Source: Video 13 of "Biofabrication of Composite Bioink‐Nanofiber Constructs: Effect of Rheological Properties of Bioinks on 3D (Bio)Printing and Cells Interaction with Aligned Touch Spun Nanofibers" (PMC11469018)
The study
The authors build layered constructs by alternating touch-spun, aligned polycaprolactone (PCL) nanofibres (mean diameter about 436 nm) with 3D-printed bioinks carrying BALB/3T3 mouse fibroblasts. They compare inks with different flow properties and examine the cells in each.

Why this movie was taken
It is one of a set of time-lapses, one per cell-suspending material. Here the ink is sodium carboxymethyl cellulose (SCMC, as labelled in the opening frame), nominally 3% w/v, between PCL fibre layers. Single-panel brightfield at 40×, no fluorescent marker, so grey levels do not report any molecule. Filming began directly after printing, at 37 °C and 5% CO2, for a nominal 24 h; the printed clock (hh:mm:ss:ms) runs from 0 to about 23 h 26 min. The frame interval is not stated. Scale bar 100 µm. Blue circles are added annotations; an inset with a close-up appears at upper right in the last frame.

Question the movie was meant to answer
How do fibroblasts in SCMC ink behave over the first day, in position, shape and contact with the fibres?

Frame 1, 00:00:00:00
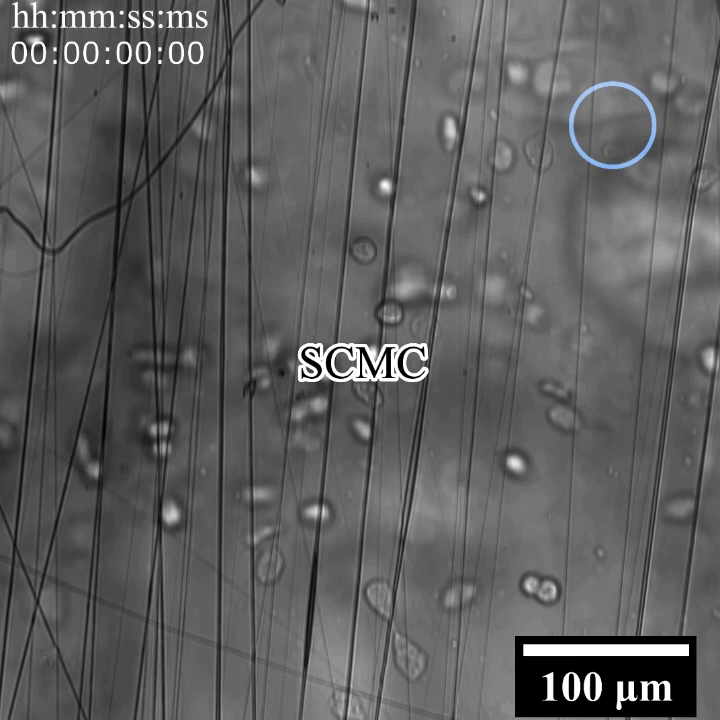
The system is a population of BALB/3T3 fibroblasts, freshly printed in a cellulose-derived ink and laid against aligned PCL nanofibres. Fibroblasts depend on anchorage: integrins bind adhesive proteins, focal adhesions form, and actomyosin pulls against the support so the cell can spread, polarise and crawl. SCMC is a negatively charged polysaccharide with no integrin-binding sites of its own, so it probably gives little grip. Bare PCL has none either, but it can adsorb adhesive proteins from serum or from the cells, and in other work fibroblasts align along such fibres. The film therefore asks whether cells held in a viscous, poorly adhesive ink can reach the fibres, attach and elongate within a day.

At time zero most cells are still suspended: they are compact, round or oval, roughly 10–20 µm across, and lie at several depths, some sharp in the fibre plane and others blurred above or below it. One touching pair could be a recent division or simply two cells stuck together. Near the lower fibres, two cells taper toward each other at a fibre. This might be early contact, but deformation during printing could look the same, and overlap in projection does not prove attachment. No broad, fibre-aligned spreading is evident yet.

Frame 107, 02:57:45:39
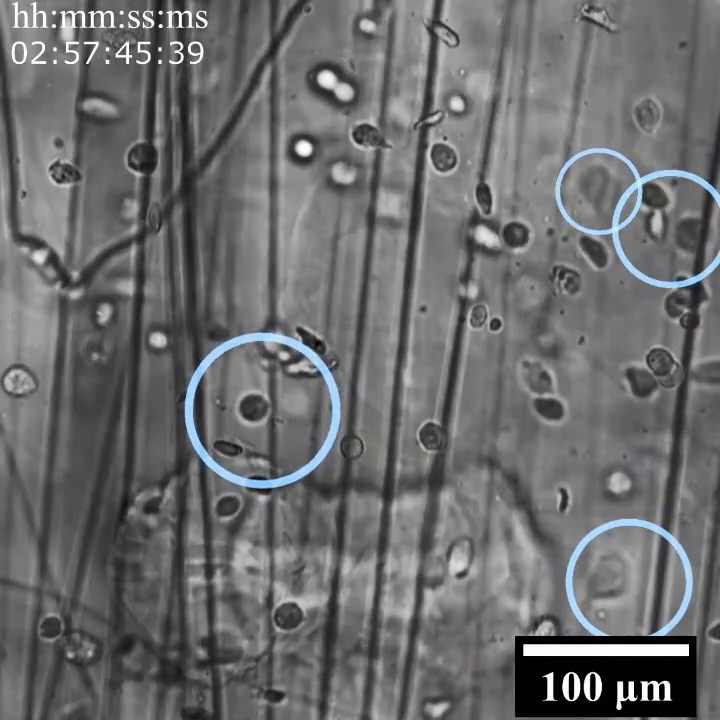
The ink is carrying most fibroblasts passively through the fibre mesh, while a few already seem to find grip and spread. Suspended cells and a large cloudy body, probably denser ink or an ink boundary, travel in broadly the same direction past fibres that barely move. Cells cover roughly 70–95 µm in the first ten minutes, mostly across the fibres, then about 2.5 µm/min near 1 h and only about 0.4 µm/min after 2.3 h. This shared, decelerating motion fits a viscous, uncrosslinked SCMC layer relaxing and perhaps taking up medium after printing, not crawling. The tapered pair seen at time zero is swept past its fibre within seven minutes, still joined by a thin strand, so its cells held each other rather than the fibre.

One circled cell at upper right turns from round into a pointed spindle, about 35–40 µm long and parallel to the fibres, by 1:14. It shifts only about 4 µm while a neighbour drifts about 18 µm, so it is probably adherent, though it has rounded again by 1:47. The circled cell beside the lower-right fibre rounds as it drifts, then pales and widens from about 21 to 27 µm just after 2:34 while cells around it keep their contrast, which favours flattening over a depth change. Most others remain round or oval.

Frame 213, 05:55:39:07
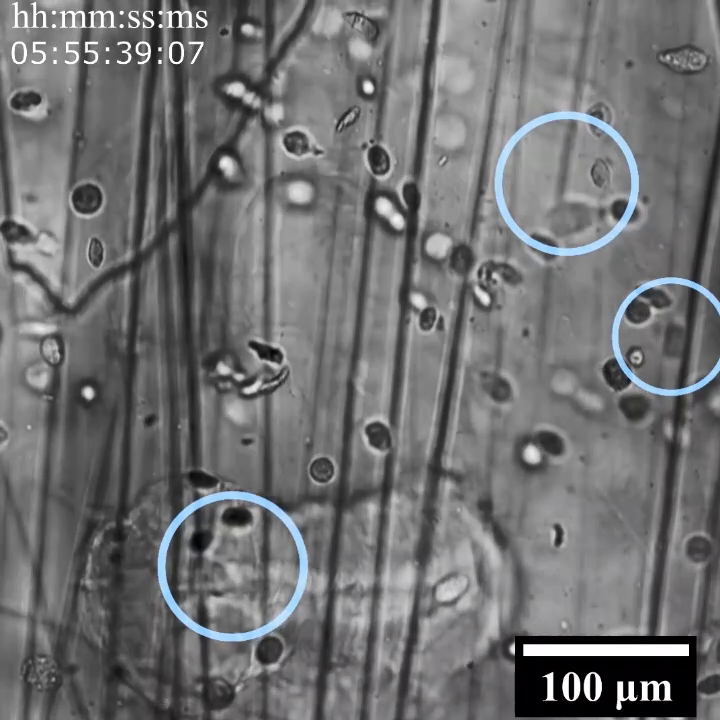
A minority of fibroblasts are now spreading and crawling, while most stay round in ink whose flow is dying away. Suspended cells still drift until about 4.5 h, then nearly stop. One cell carries a short, tail-like projection along unchanged, so that tail is not anchoring it.

Left of centre, a round circled cell about 17 µm across flattens within minutes after 3:31, sends out long, thin processes, and is Y-shaped by about 4:00, spanning some 45 µm. It then gathers, slips past a dark oval neighbour and by 4:25 has travelled about 95 µm, while nearby cells shift only 15–20 µm. That leaves roughly 1.5 µm/min of its own movement, which favours active crawling, probably by actin-driven protrusion. Its broad edge keeps changing shape afterwards while neighbours barely move.

At upper right, a pale, broad cell gives way to a compact one around 4 h, then to pale outlines again. Mitotic rounding and respreading could explain this, but two daughters are not resolved and crawling cells round up too. The pale shapes do not follow the fibres, so their support is uncertain.

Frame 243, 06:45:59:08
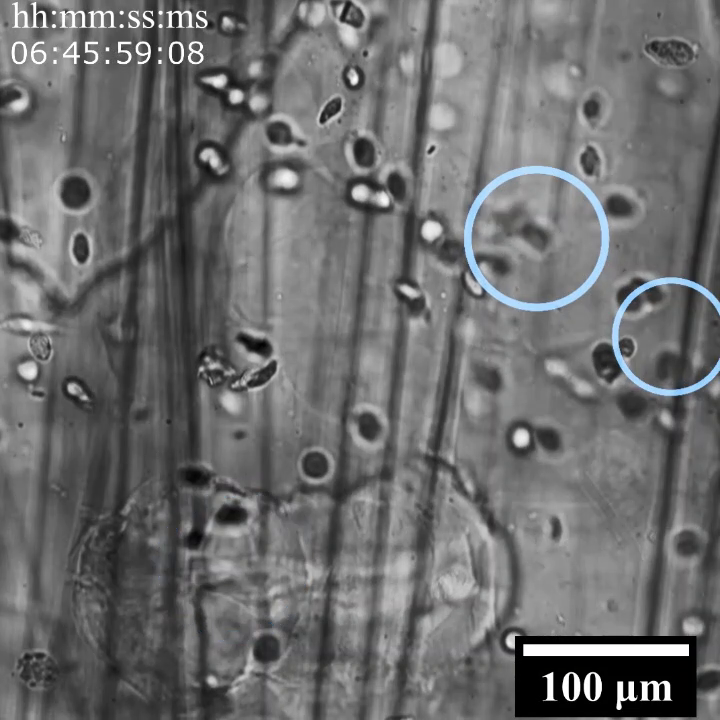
One fibroblast is probably crawling past a round neighbour, alternately flattening and contracting. At 5 h 56 min it is a broad, pale shape beside a compact cell that was already there. It gathers up against that cell within minutes, overlaps it, shows as a separate round body on the far side by 6 h 29 min, then turns ragged and pale again. That is roughly 35 µm in about half an hour, near 1 µm/min, while its neighbour hardly moves. Cycles of protrusion and actomyosin contraction would fit; ink flow alone would carry both cells. The pairing is therefore better read as an encounter, which weakens my earlier suggestion of mitosis here, although the overlapping bodies are hard to tell apart.

A faint cell near the right-hand fibre also shifts about 15 µm along it, against the slight residual drift, so it may be using the fibre as a track; contact is unproven. Most other cells remain round and largely passive.

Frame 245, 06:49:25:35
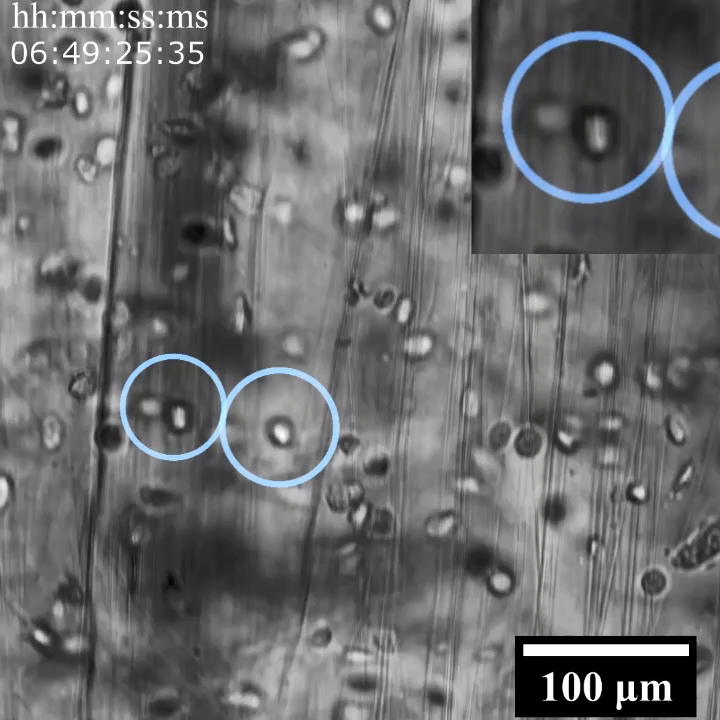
The recording has cut to a different part of the construct, so the replacement of cells and fibres in under four minutes is not a biological change, and no cell can be followed across it. The crawling cell's fate is unknown.

At almost 7 h, fibroblasts here are more crowded but in a similar state: most are compact, round or oval, and spread over several depths. Some ovals lie with their long axis along the fibres, while others lie across them. That mixture does not yet suggest contact guidance, in which adhesions forming along a fibre would draw a cell out lengthwise. Weak grip in SCMC remains the likely explanation.

The enlarged circled cell is a compact oval with a dark line down its length. This could be a chromosome plate or early cleavage, but a fibre crossing it would look the same, since the line runs parallel to the fibres. Its pale neighbour and the rounded cell in the next circle provide starting positions for judging later movement, spreading or division.

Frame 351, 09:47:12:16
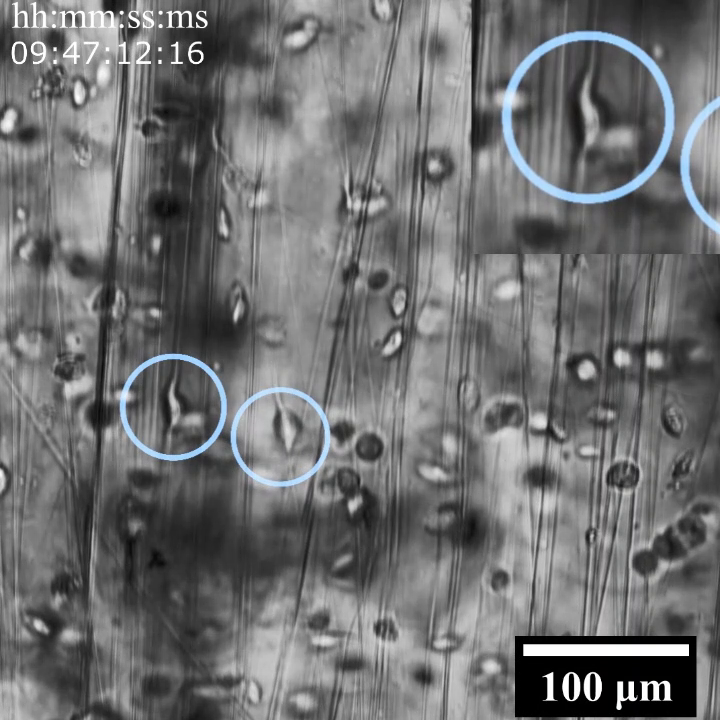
Two fibroblasts are now polarising along the fibres, the clearest sign so far of contact guidance in SCMC. The enlarged cell stays compact until about 7 h 50 min, tapers by 8 h 17 min, then draws out to roughly 40 µm by 9 h 17 min, more than twice its earlier length, and changes little afterwards.

Its neighbour is less steady. It puts out a lower process from about 7 h 26 min, its body slides into that process by 8 h 37 min, and an upper process is clear by 9 h 20 min. Just after 9 h 30 min the lower end lets go and the body recoils upward, about 12 µm in all, leaving a pointed spindle with one fine process. Such a recoil fits adhesions failing under actomyosin tension.

The enlarged cell holds its place while pale, out-of-focus neighbours drift past, so it is probably anchored, perhaps through integrins on proteins adsorbed to PCL. Its wavy outline suggests it is not yet pulled taut. The apparent side arm is more likely one of those drifting neighbours than a branch.

No division followed, which weakens my chromosome-plate reading of the dark line. Most other cells remain round or oval, so attachment is still a minority event, probably limited by fibre access.

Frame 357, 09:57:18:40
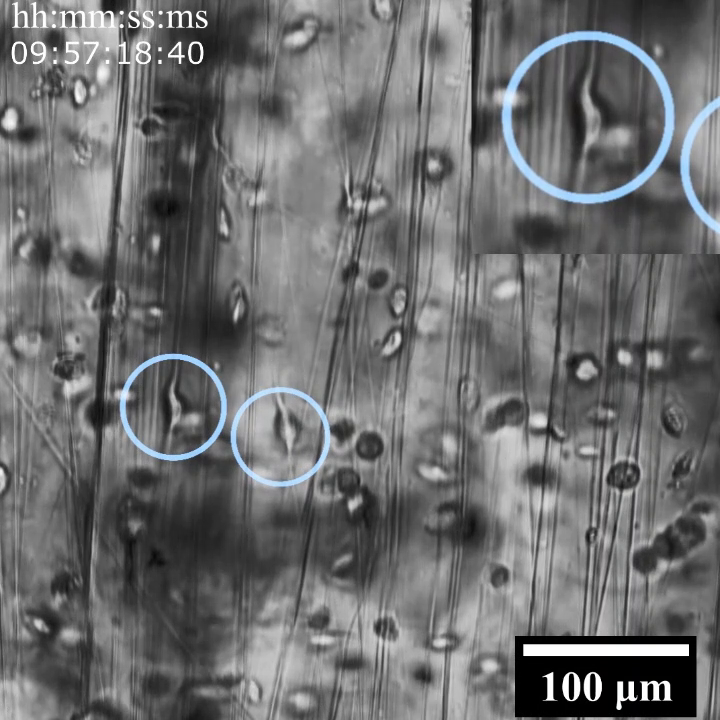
The second circled fibroblast is becoming bipolar again, regrowing a lower process along the fibre direction after its recoil. At 9 h 47 min its lower end was a short point. By 9 h 57 min a fine extension reaches roughly 10 µm farther, while the body slims and the opposite process persists. That is about 1 µm/min, a plausible rate for actin-driven protrusion. Surrounding cells hardly shift, so ink flow is an unlikely cause. The tip probably gains grip through new integrin adhesions on the fibre, letting the cell redistribute its cortex and cytoplasm lengthwise. Part of the fine line could be the fibre itself, so the length is approximate.

The enlarged cell stays elongated and in place, slightly thinner at its lower end, which supports anchorage. A round, two-lobed cell farther right changes outline without spreading, perhaps by cortical contraction or blebbing, or two overlapping cells shifting. Most others remain round, so only fibre-associated cells show clear progress.

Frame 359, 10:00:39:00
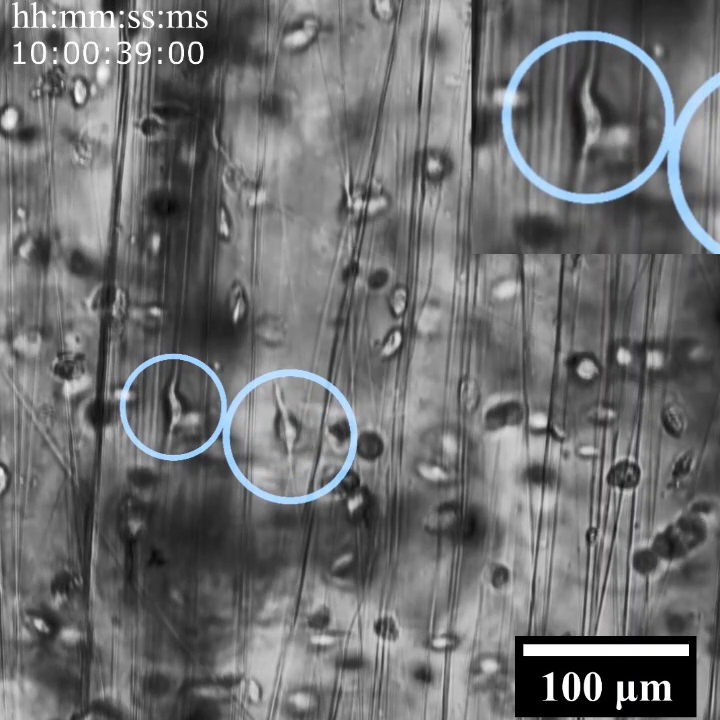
The two fibre-associated fibroblasts are holding their elongated shapes, with little real change in just over three minutes. The second circled cell keeps its slim body and a process at each end, spanning roughly 55–60 µm along the fibres. Both ends are easier to see partly because the marker circle was enlarged, so any growth of the tips is at most a few micrometres and can't be separated from the fibre line beneath. Persistence of both processes favours adhesion at more than one point, probably with actin and microtubules supporting them, over a brief probing extension. The enlarged cell is also unchanged, as expected if it is anchored.

The two-lobed cell farther right now looks like a smoother, single oval with a paler middle, while its neighbours stay put. Such a rapid, reversible change fits cortical contraction or blebbing in a cell without firm attachment, though two overlapping cells remain possible. The surrounding round cells are static, so ink flow is now negligible here.

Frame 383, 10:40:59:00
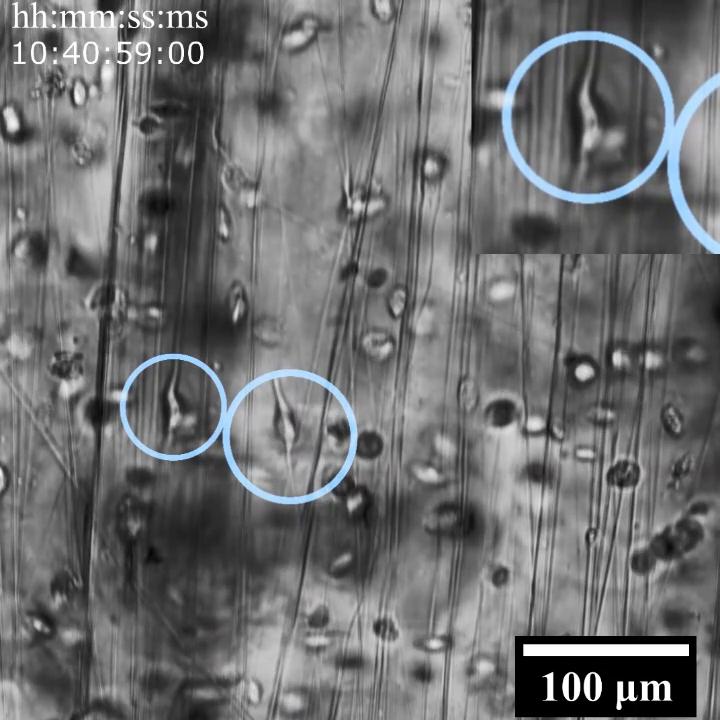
The two fibre-guided fibroblasts are maintaining their polarity rather than extending it. Both keep their position and length for 40 minutes, while many suspended cells creep a few micrometres in a shared direction. Ink flow is therefore slow rather than fully stopped, a small correction to my last note, and resistance to it strengthens the case for adhesion to PCL. The pale body beside the enlarged cell also shifts slightly, supporting a separate neighbour over a branch.

Loosely held cells change more. The two-lobed cell rounds into a compact body about 18 µm across by roughly 10:20 and stays so, which fits cortical actomyosin contraction, although two overlapping cells could still have moved into line.

Near the central fibres, a bright, tapered oval abruptly becomes a broad, grainy body between 10:27 and 10:34, its centre moving about 9 µm, while the oval above it holds still. It may have lost its hold and turned broadside, begun to spread, or started blebbing or swelling through injury; its later shape should help distinguish these.

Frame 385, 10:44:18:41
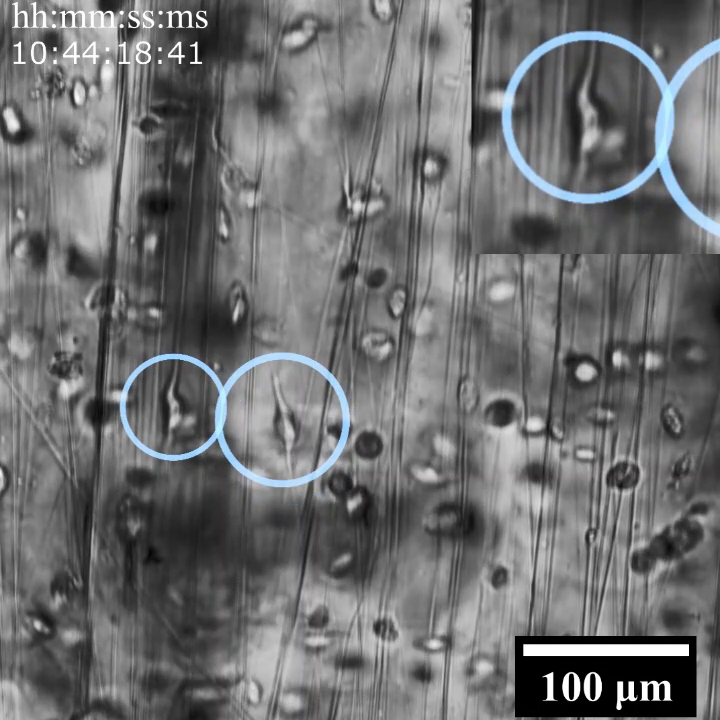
The two fibre-guided fibroblasts are still holding their bipolar shapes, with no resolvable growth or retraction in just over three minutes. The second circled cell keeps its body in place and a process at each end, spanning about 60 µm. Its upper tip and the round cell to its lower right only look new because the marker circle no longer covers them. At the roughly 1 µm/min seen during its earlier extension, a few micrometres of growth would be hard to separate from the fibre line, so its adhesions are probably stable, but slow tip probing can't be excluded.

The broad, grainy body near the central fibres also persists without spreading further. A brief contraction is therefore less likely, though reorientation and injury both remain possible. The formerly two-lobed cell keeps its compact outline; the shift in its internal texture is too slight to call a cleavage furrow. Surrounding cells barely move, so ink flow adds little over this interval.

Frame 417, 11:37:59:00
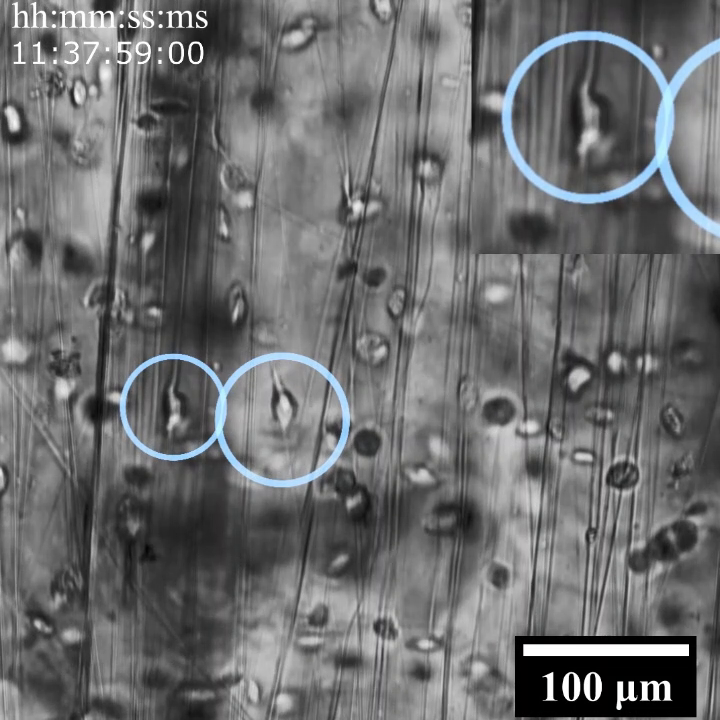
The second circled fibroblast is losing its bipolar shape. Its lower process shortens as the body broadens and shifts about 8–10 µm toward the retained upper process, cutting its length from about 60 to 40 µm. The retreat is uneven: the cell swells by 11:04, is slimmer at 11:11, is most compact around 11:31, then ends as a teardrop with the upper process still distinct. Adhesions at the lower end probably released, letting actomyosin pull the cell inward. My reading of stable adhesion at both ends was too strong. The body moves along the fibres while suspended cells creep mostly sideways, so drift alone doesn't explain it. This could begin crawling or be partial detachment, and some of the lost length may be a focus change.

The enlarged cell remains elongated, while its pale side body fades or merges with it, consistent with a shifting neighbour. Farther right, a round cell becomes angular, and another, probably the formerly two-lobed one, deforms around 11:11 and rerounds, suggesting active cortices without stable spreading.

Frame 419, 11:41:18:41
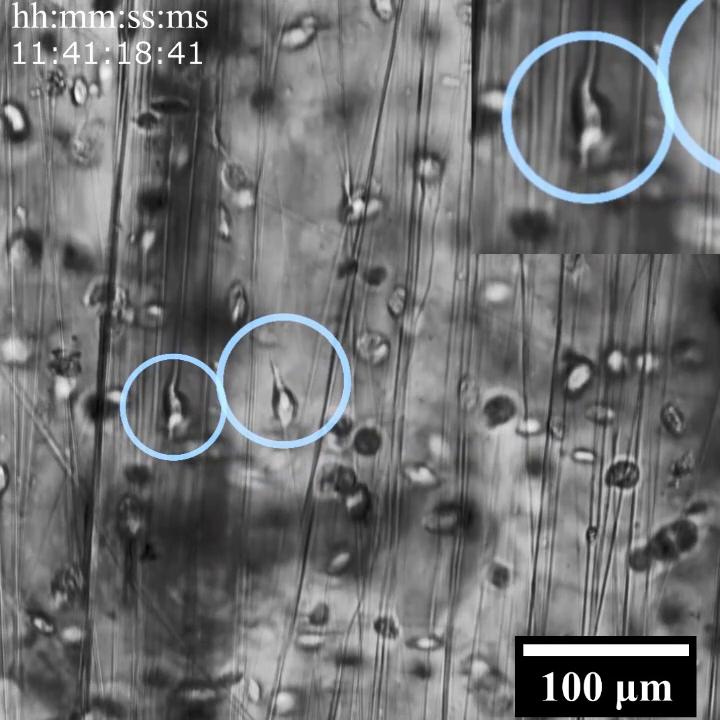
The second circled fibroblast has paused after its retraction. It keeps the teardrop shape, with a narrow leading-type process above and a short point below, so the lower process has neither regrown nor collapsed further. The body edges perhaps 2–3 µm toward the retained process while nearby round cells shift about 1 µm, too little to call crawling. The upper process looks longer mainly because the marker circle no longer crosses its tip. Holding this asymmetry suggests that the upper adhesions still grip and actomyosin tension is balanced, which slightly favours a polarised, attached cell over one detaching. The enlarged cell is unchanged.

Loosely held cells are livelier. The cell farther right that had turned angular is a smooth oval again within about three minutes, and the round cell nearest it shows a slightly notched lower edge. Rapid, reversible deformation like this fits cortical contraction or blebbing without lasting adhesion, although slight rotation or a focus change could contribute.

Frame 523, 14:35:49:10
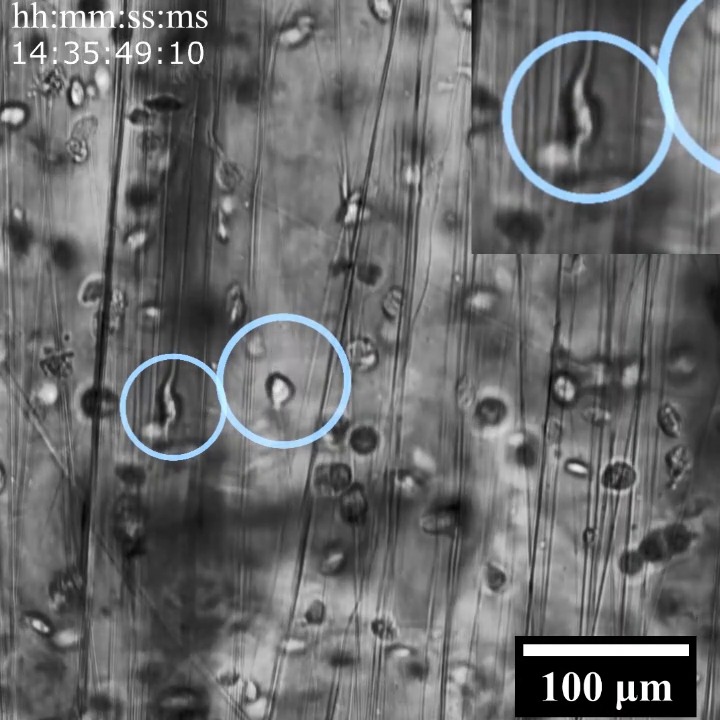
The second circled fibroblast is crawling back and forth along the fibre direction. It re-elongates into a spindle by 12:11, then moves toward its retained upper process, trailing a tail at 13:09. By 13:39 its body is compact and has covered about 35 µm, near 0.3 µm/min. It then reverses, returning roughly 25–30 µm by 14:36, mostly in the last half hour. Neighbours creep only a few micrometres sideways, so this favours active migration over the partial detachment I considered earlier. Front protrusion and actomyosin-driven rear retraction probably power it; the reversal, close to a pale neighbour, might be contact inhibition or simply unstable polarity. Its final teardrop shape suggests reduced grip.

The enlarged cell stays anchored, slimmer and still wavy. A pale body passes from its right side to its left with the drift, strengthening the neighbour reading over a branch. Farther right, the previously angular cell rounds up, and faint strands now cross beside it, possibly processes, though their owner is unclear. Most cells remain round.

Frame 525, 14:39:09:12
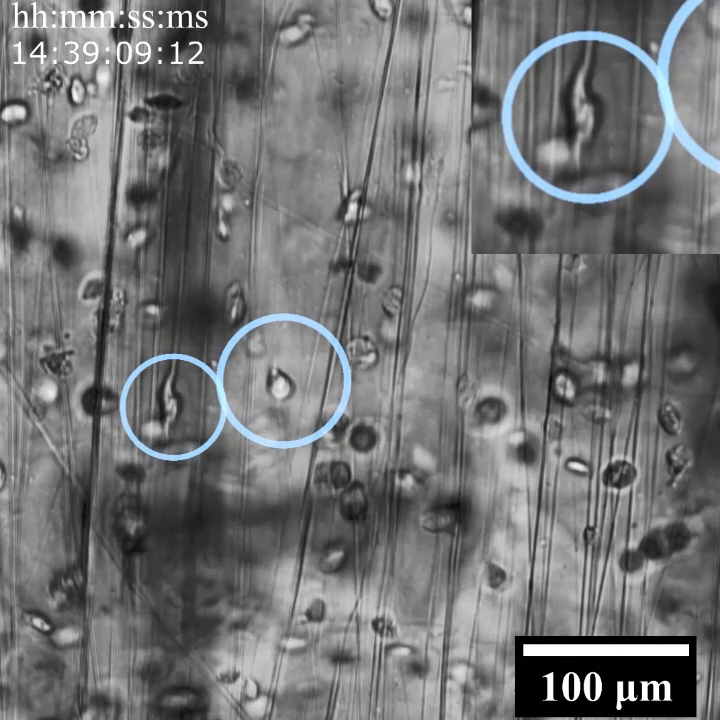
The second circled fibroblast appears to be reversing its polarity. At 14:36 its blunt end faced up and a short tail pointed down; within about three minutes the tail has drawn in by roughly 5 µm and a small tip has pushed out 3–4 µm at the opposite end, while the body moves up only a micrometre or two. Protrusion near 1 µm/min suits actin assembly at a new front, with actomyosin pulling in the old one. Because the body has barely moved, this is a switch in shape rather than renewed travel, and a poorly attached cell tipping in the ink, or the slight focus shift that also sharpens some crossing strands, could contribute. If real, it favours unstable polarity over lasting contact inhibition as the cause of the earlier reversal.

The enlarged cell keeps its place and length, with its lower half slightly fuller, perhaps from cytoplasm shifting within an anchored cell or from focus. Most other cells remain round and nearly still.

